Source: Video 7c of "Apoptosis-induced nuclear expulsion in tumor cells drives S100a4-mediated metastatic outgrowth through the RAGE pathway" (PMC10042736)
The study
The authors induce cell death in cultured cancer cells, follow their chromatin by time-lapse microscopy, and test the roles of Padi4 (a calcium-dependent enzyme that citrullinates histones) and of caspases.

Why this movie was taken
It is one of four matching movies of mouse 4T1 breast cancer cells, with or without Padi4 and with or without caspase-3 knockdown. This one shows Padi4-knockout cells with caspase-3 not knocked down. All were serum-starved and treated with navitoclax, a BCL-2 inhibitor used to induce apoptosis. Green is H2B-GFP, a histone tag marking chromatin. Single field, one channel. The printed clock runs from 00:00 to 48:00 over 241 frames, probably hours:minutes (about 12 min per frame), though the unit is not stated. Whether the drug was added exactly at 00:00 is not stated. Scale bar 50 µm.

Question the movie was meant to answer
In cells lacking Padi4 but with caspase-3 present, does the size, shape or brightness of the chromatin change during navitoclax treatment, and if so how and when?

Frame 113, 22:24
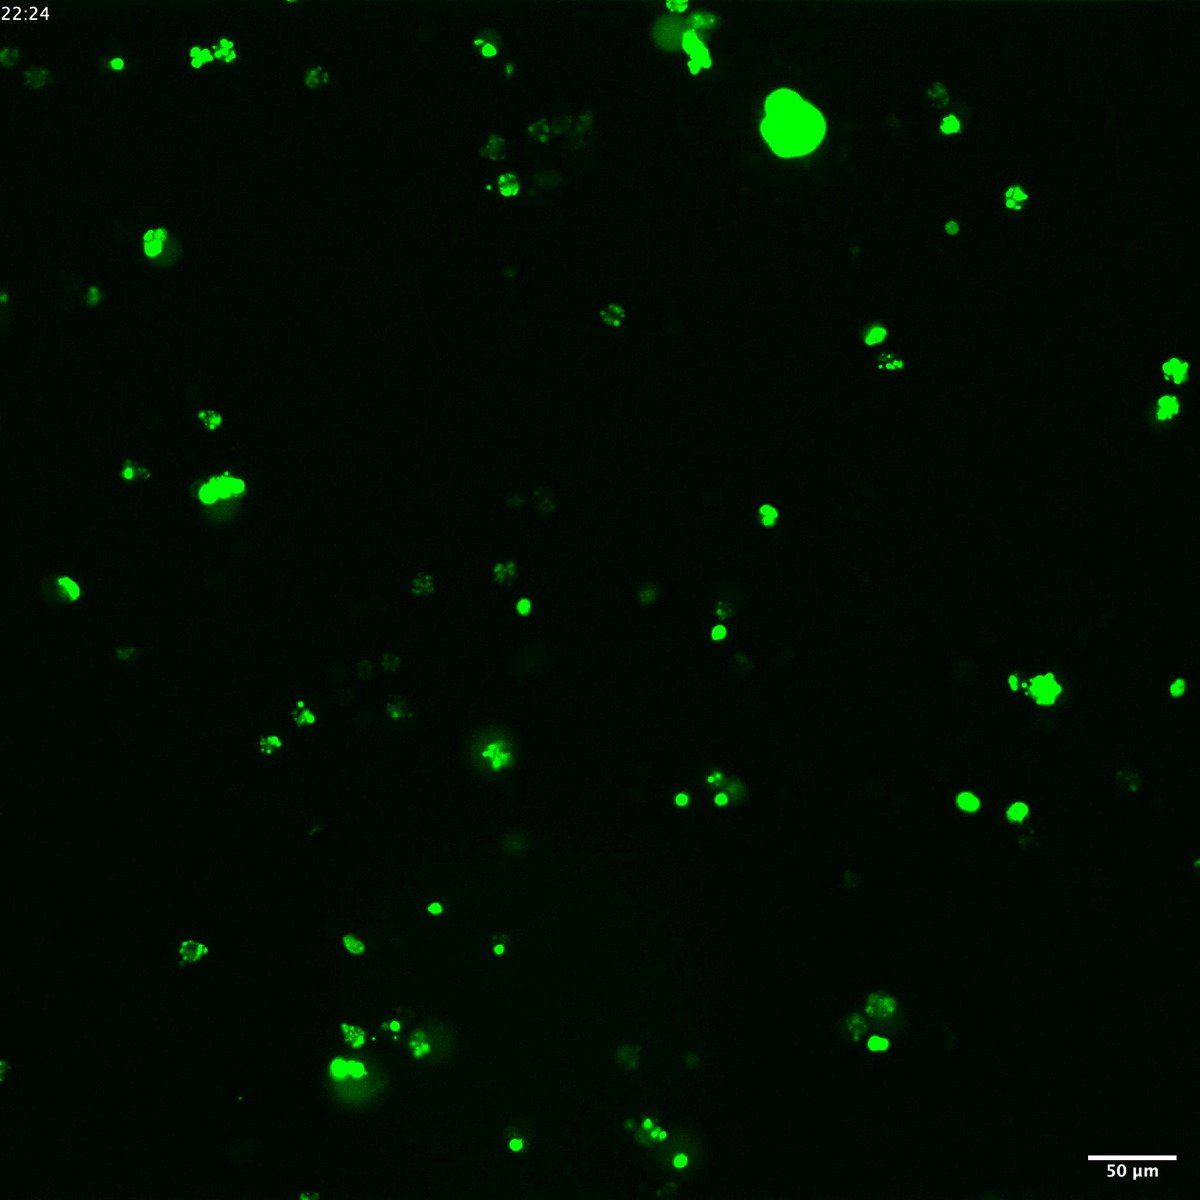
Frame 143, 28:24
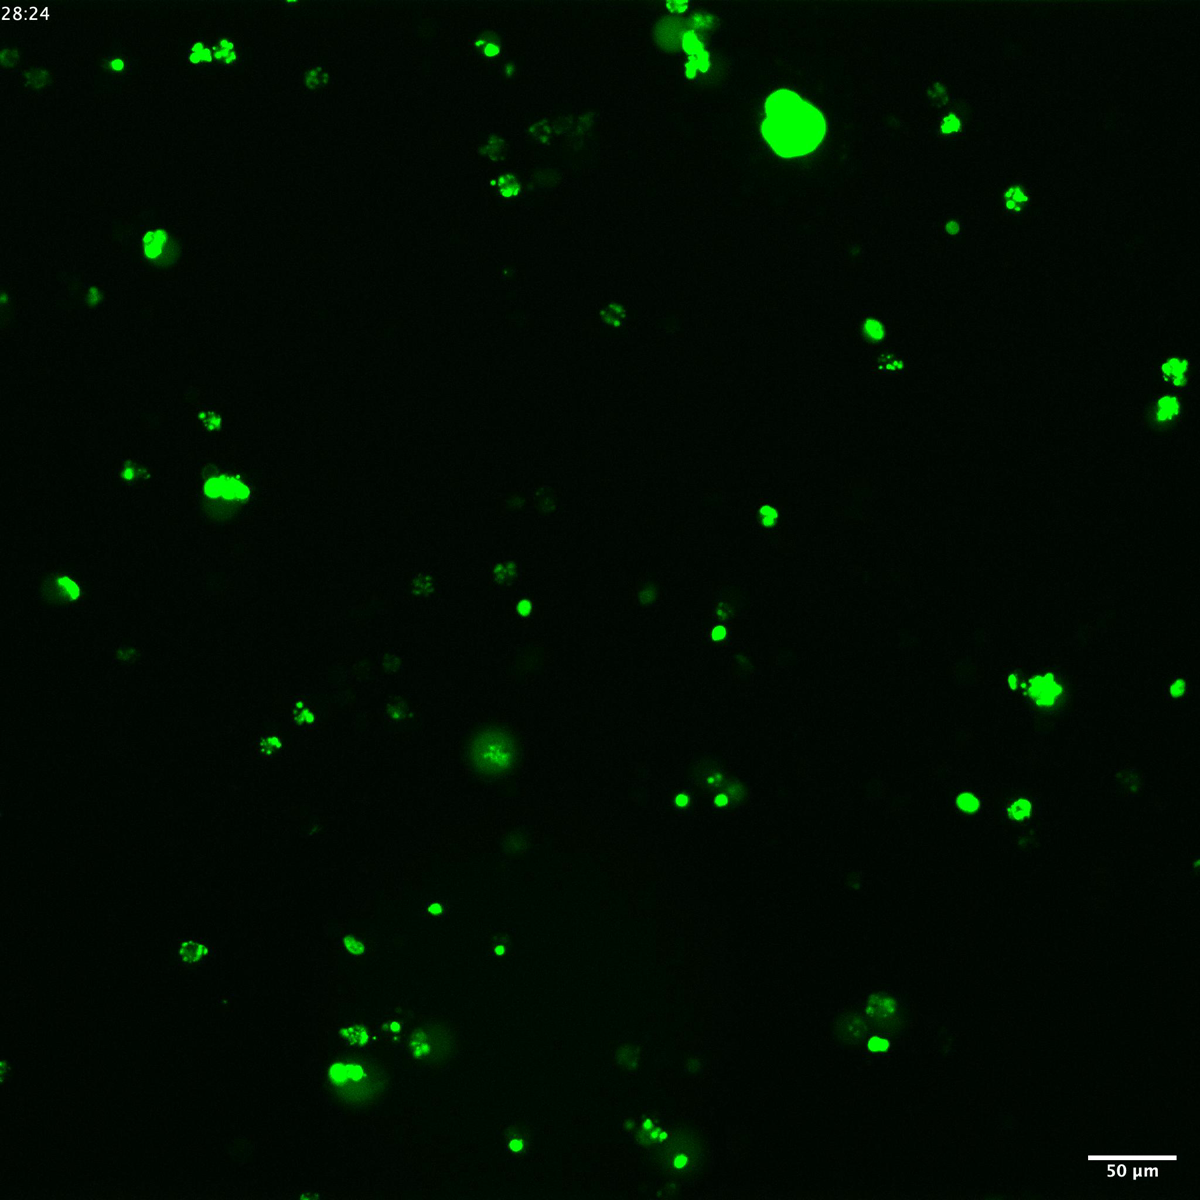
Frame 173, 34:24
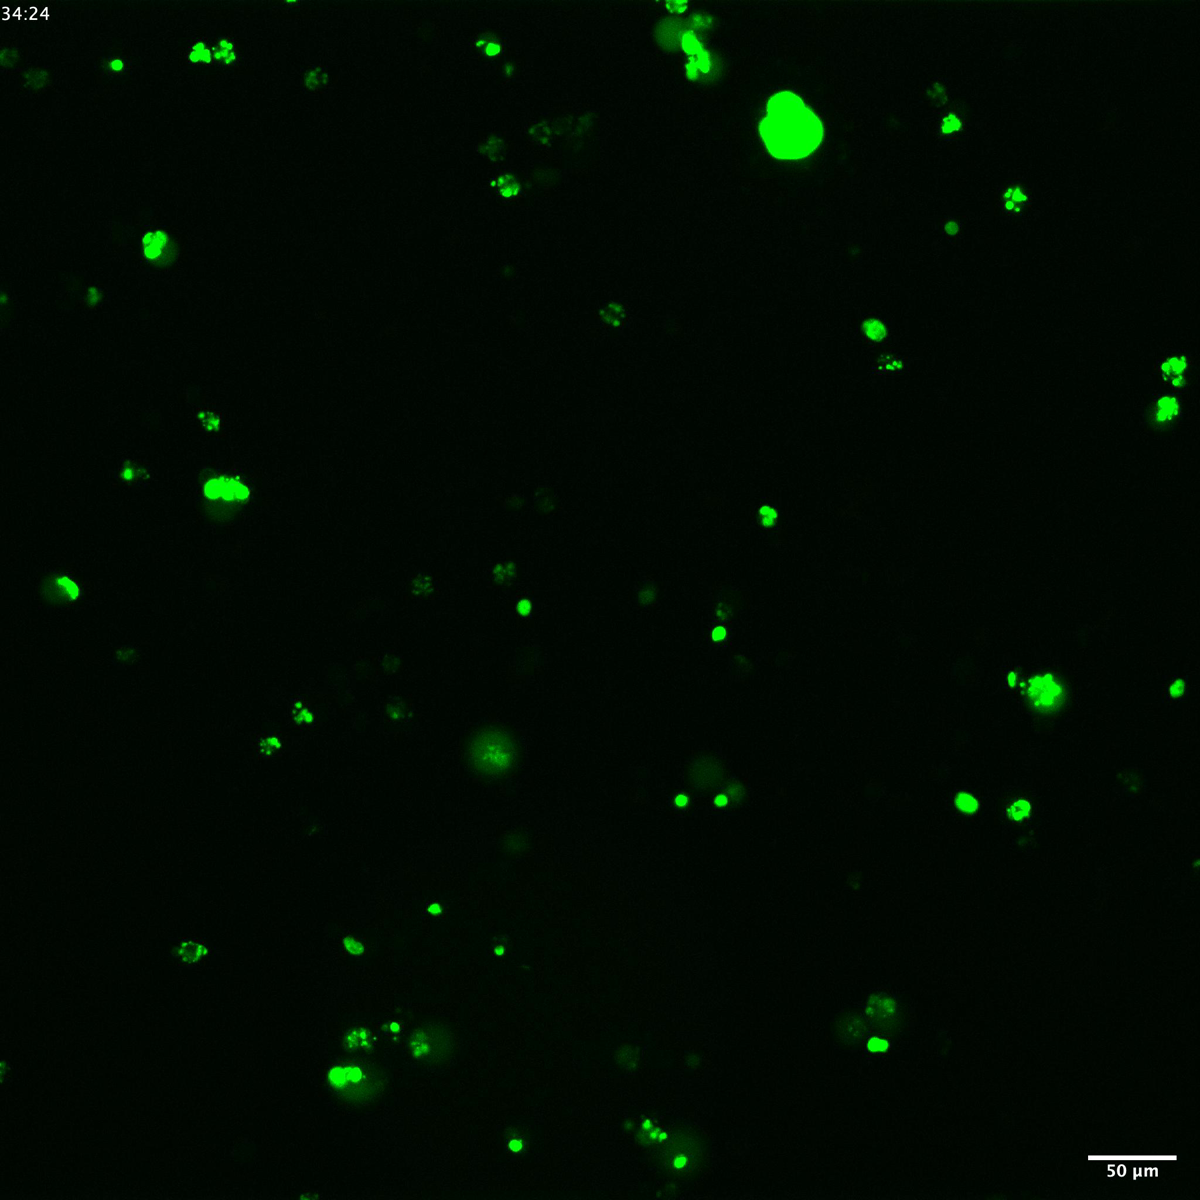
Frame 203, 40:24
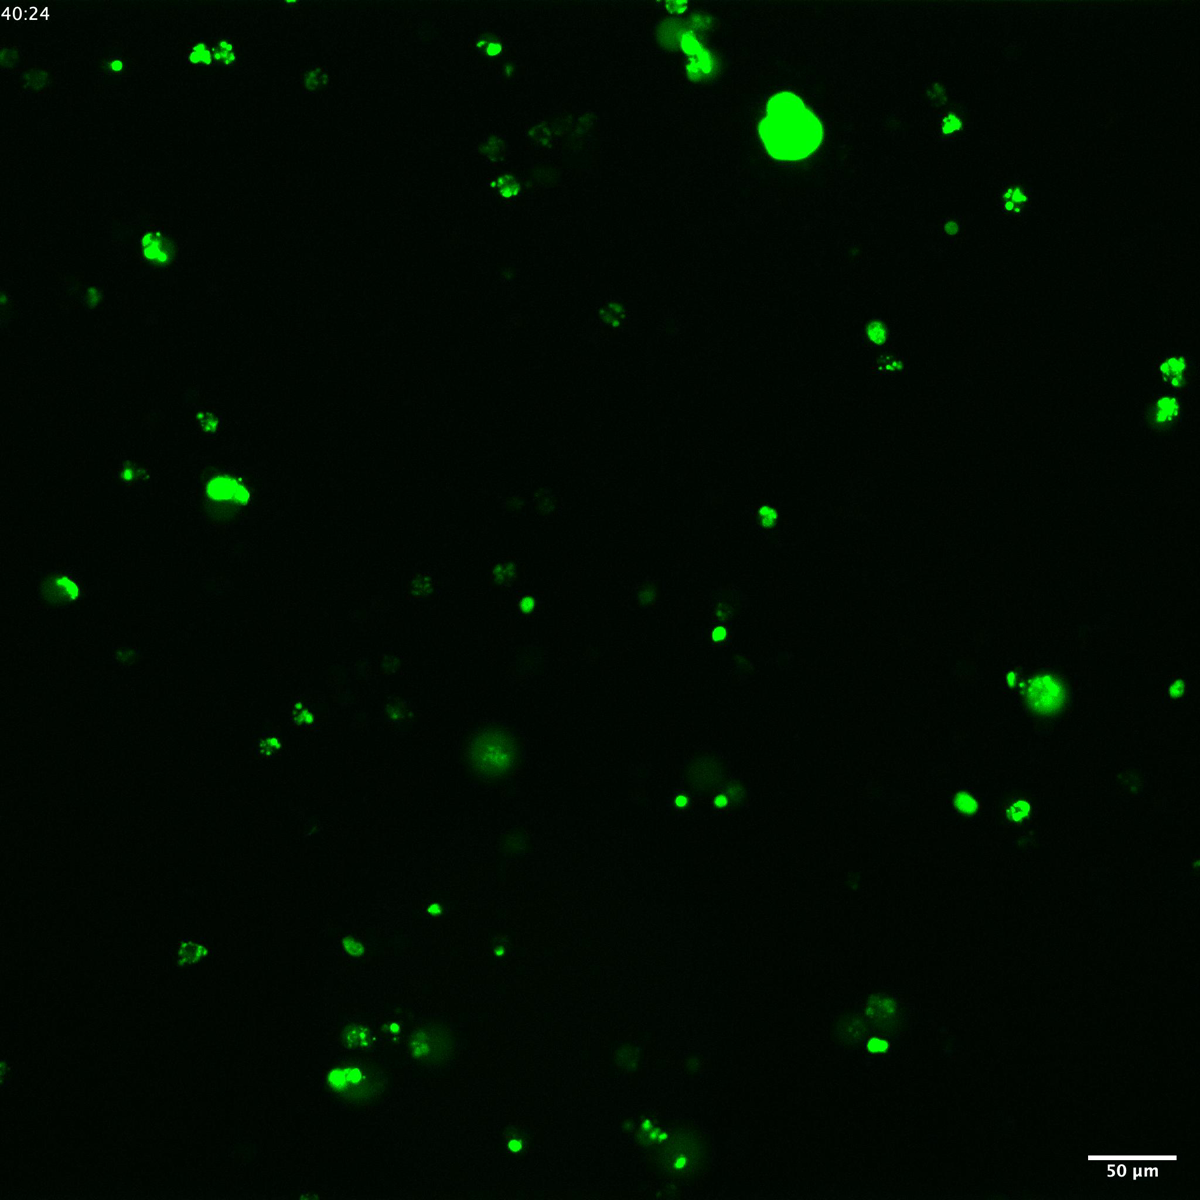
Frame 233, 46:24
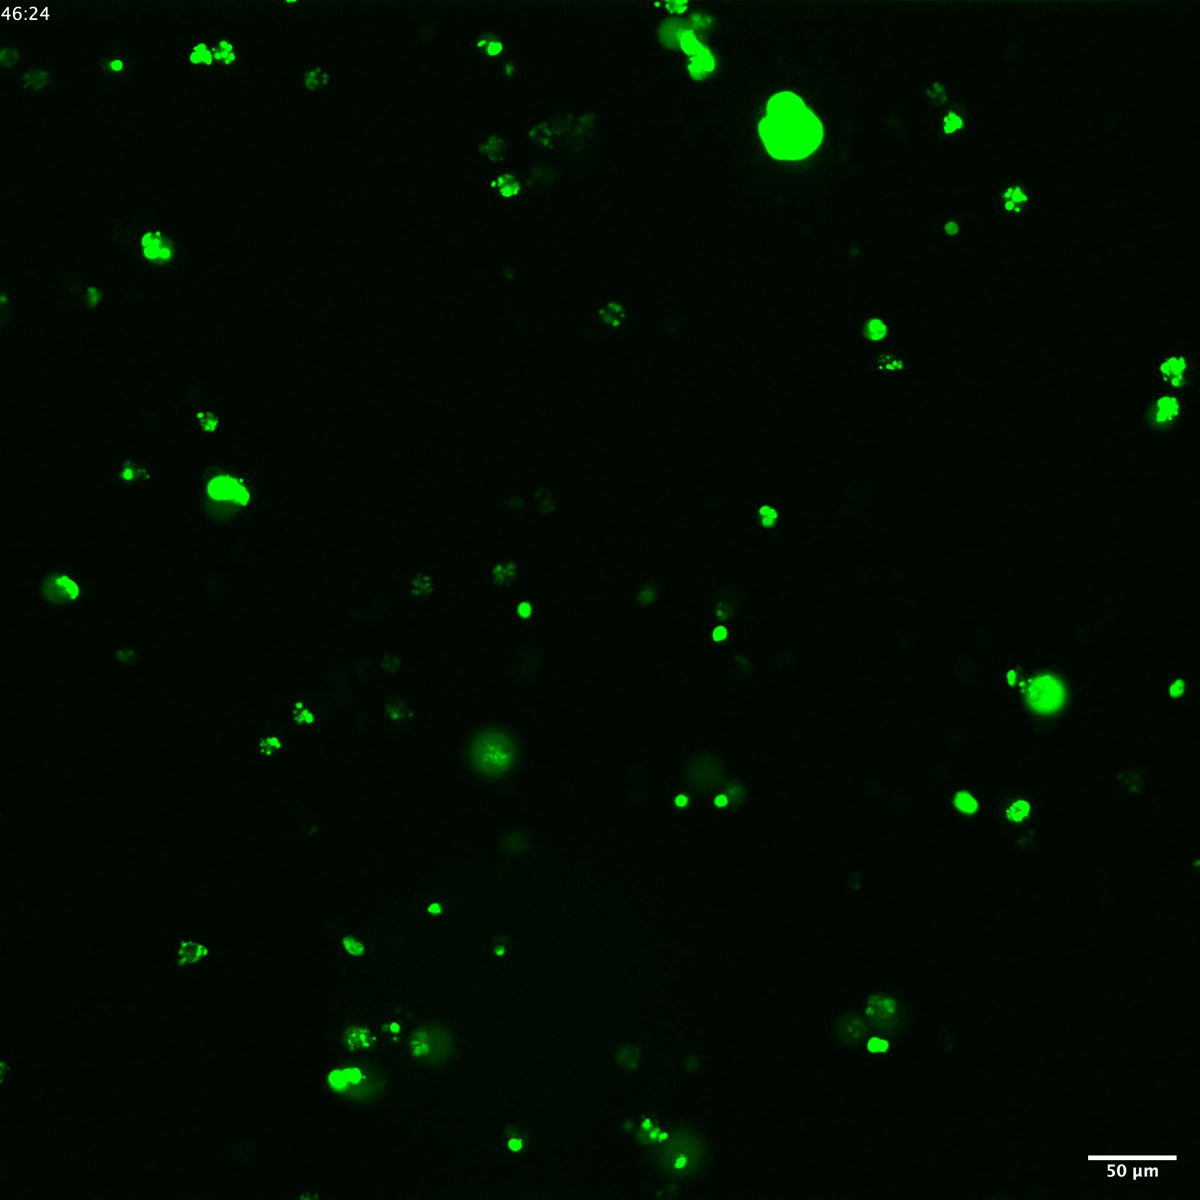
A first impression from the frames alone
Condensed chromatin dissolves into a sphere of fixed width. Seen: in three cells the bright pieces fade or blend while the surrounding sphere gains signal and keeps its width (about 30, 20 and 25 µm). These events begin many hours apart, long after fragmentation. Inference: this is dissolution inside a pre-set boundary, unlike swelling chromatin that pushes its boundary outward. It may be a separate Padi4-independent endpoint driven by nucleases or proteases, and in a single late image it could be miscounted as Padi4-type expansion.

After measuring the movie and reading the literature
Dead-cell chromatin slowly fills a round balloon
Hours after three dying tumour cells without Padi4 had broken up their nuclei, the tagged chromatin protein faded from the bright pieces and filled a round space around them; in one of the three that space clearly kept its size and held the signal for about 20 hours, and one cell that still had Padi4 did much the same.

What cannot be tested comes first. This movie has one channel, no brightfield, no membrane or DNA dye and no inhibitors, so the nature of the round boundary and the cause of the change are inferred.

Starved, navitoclax-treated 4T1 cells lacking Padi4 break up their nuclei within hours. Much later, 3 of the 3 named cells trade bright pieces for a round glow.

Only cell A clearly fits 'fixed width'. A faint sphere about 29 µm wide is present at frame 84 while the core is compact. Over 6.4 h it brightens about six-fold and the core fades, with the half-maximum radius at 12.7-13.3 µm. Total signal is then flat for about 20 h. Against this, fits before frame 84 are smaller (25-28 µm), where glare is strong, and part of the core persists.

In B the beads vanish, but the sphere grows from about 19 µm to 22.6 during filling and 25.5 afterwards. B's unsaturated total falls before filling and nearly doubles during it, so simple transfer is not the whole account; dequenching, a pH effect on GFP, display scaling or out-of-plane material could contribute. C is saturated and its 20% edge moves outward by about 13%.

Loss of focus is unlikely: B's beads do not broaden beyond their starting width and the neighbouring ball stays compact.

The likely container is the membrane balloon of secondary necrosis. In the paper's brightfield movie of Padi4KO cells under Raptinal, dying cells grow clear balloons, but I did not see them fill with GFP.

The process is not confined to Padi4 loss: in the Padi4WT movie 2 of 9 fitted cells filled slowly, 1 without widening. No clear case appeared at 18 positions in the two caspase-3-knockdown movies; that is too few, and too loosely chosen, for a rate. Nucleases and proteases are untested.

The paper reports that Padi4KO cells lyse without nuclear expulsion and checks-20% positive KO cells false positives. Its navitoclax curve is a median ending near 27 h. It does not describe this late filling in what I read. Slow nucleosome exit after membrane swelling in apoptotic cells is already published (PMC4649531), as is GSDME-driven ballooning.

Verdict: real but over-generalised. It is a new case of known secondary necrosis, with fixed-width filling and long retention shown together in one cell, and a caution against reading late single images as Padi4-type expansion.

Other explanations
1. Beads drift out of focus (about 5%). Against: B's beads do not broaden beyond 5 µm and vanish; neighbour stays compact. For: no z-stack, and B's total changes unexplained.

2. Glare from saturated cores (about 3% as whole explanation). Against: halo brightens as core dims. It may explain early faint halos and their widths.

3. Chromatin swelling that carries its boundary outward (about 20%; most plausible for C and part of B, whose edges grow). Against for A: steady radius over a six-fold rise with a clumpy core inside.

4. Cleaved or free GFP, not histone, fills the sphere (about 30%, compatible with the best explanation). For: smooth fill. Against: contained for about 20 h in A. Untestable without a DNA dye.

5. Incomplete knockout (about 5%): no Padi4 staining in the movie; the paper's blots support the lines.

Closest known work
Nearest, opened: PMC4649531. Dying HeLa cells shrink, the plasma membrane swells abruptly at about 5 h, and DNA/nucleosomes leave slowly over the next 5 h; caspase-, calpain- and Cl- -dependent. Same: order and hours-long pace. Differs: HeLa, other triggers, DNA dye, release to outside. Left as new: a Padi4KO setting, many-hour delay after fragmentation, and near-fixed-radius filling with about 20 h retention, the last two together in 1 cell.

PMC5216131 (opened): caspase-3 cleavage of DFNA5/GSDME causes ballooning in secondary necrosis; chromatin filling not in passages read.

PMC5752838 (opened): review; no histone filling in passages read. PMC12401683 and PMC6288192: opened, background only. PMC10657445: abstract only, NINJ1 activated by swelling.

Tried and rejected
First coordinates were wrong (figure-title offset); checks discarded for the three cells, whole-field checks kept. Opening-based disc counts were not used as event counts: they include moved cells, large cells and glare. Other Padi4KO cells with a faint sphere around persisting pieces, near (432,1043), (675,1149), (58,588) and (156,248), were judged by eye only and are not counted. Sphere fits before about frame 84 in A and frame 120 in B are unreliable. Mass balance for C abandoned (saturation). Smooth swelling in 7b, e.g. (817,207), not counted. 7a fits of (722,277) and (355,578) were unstable.

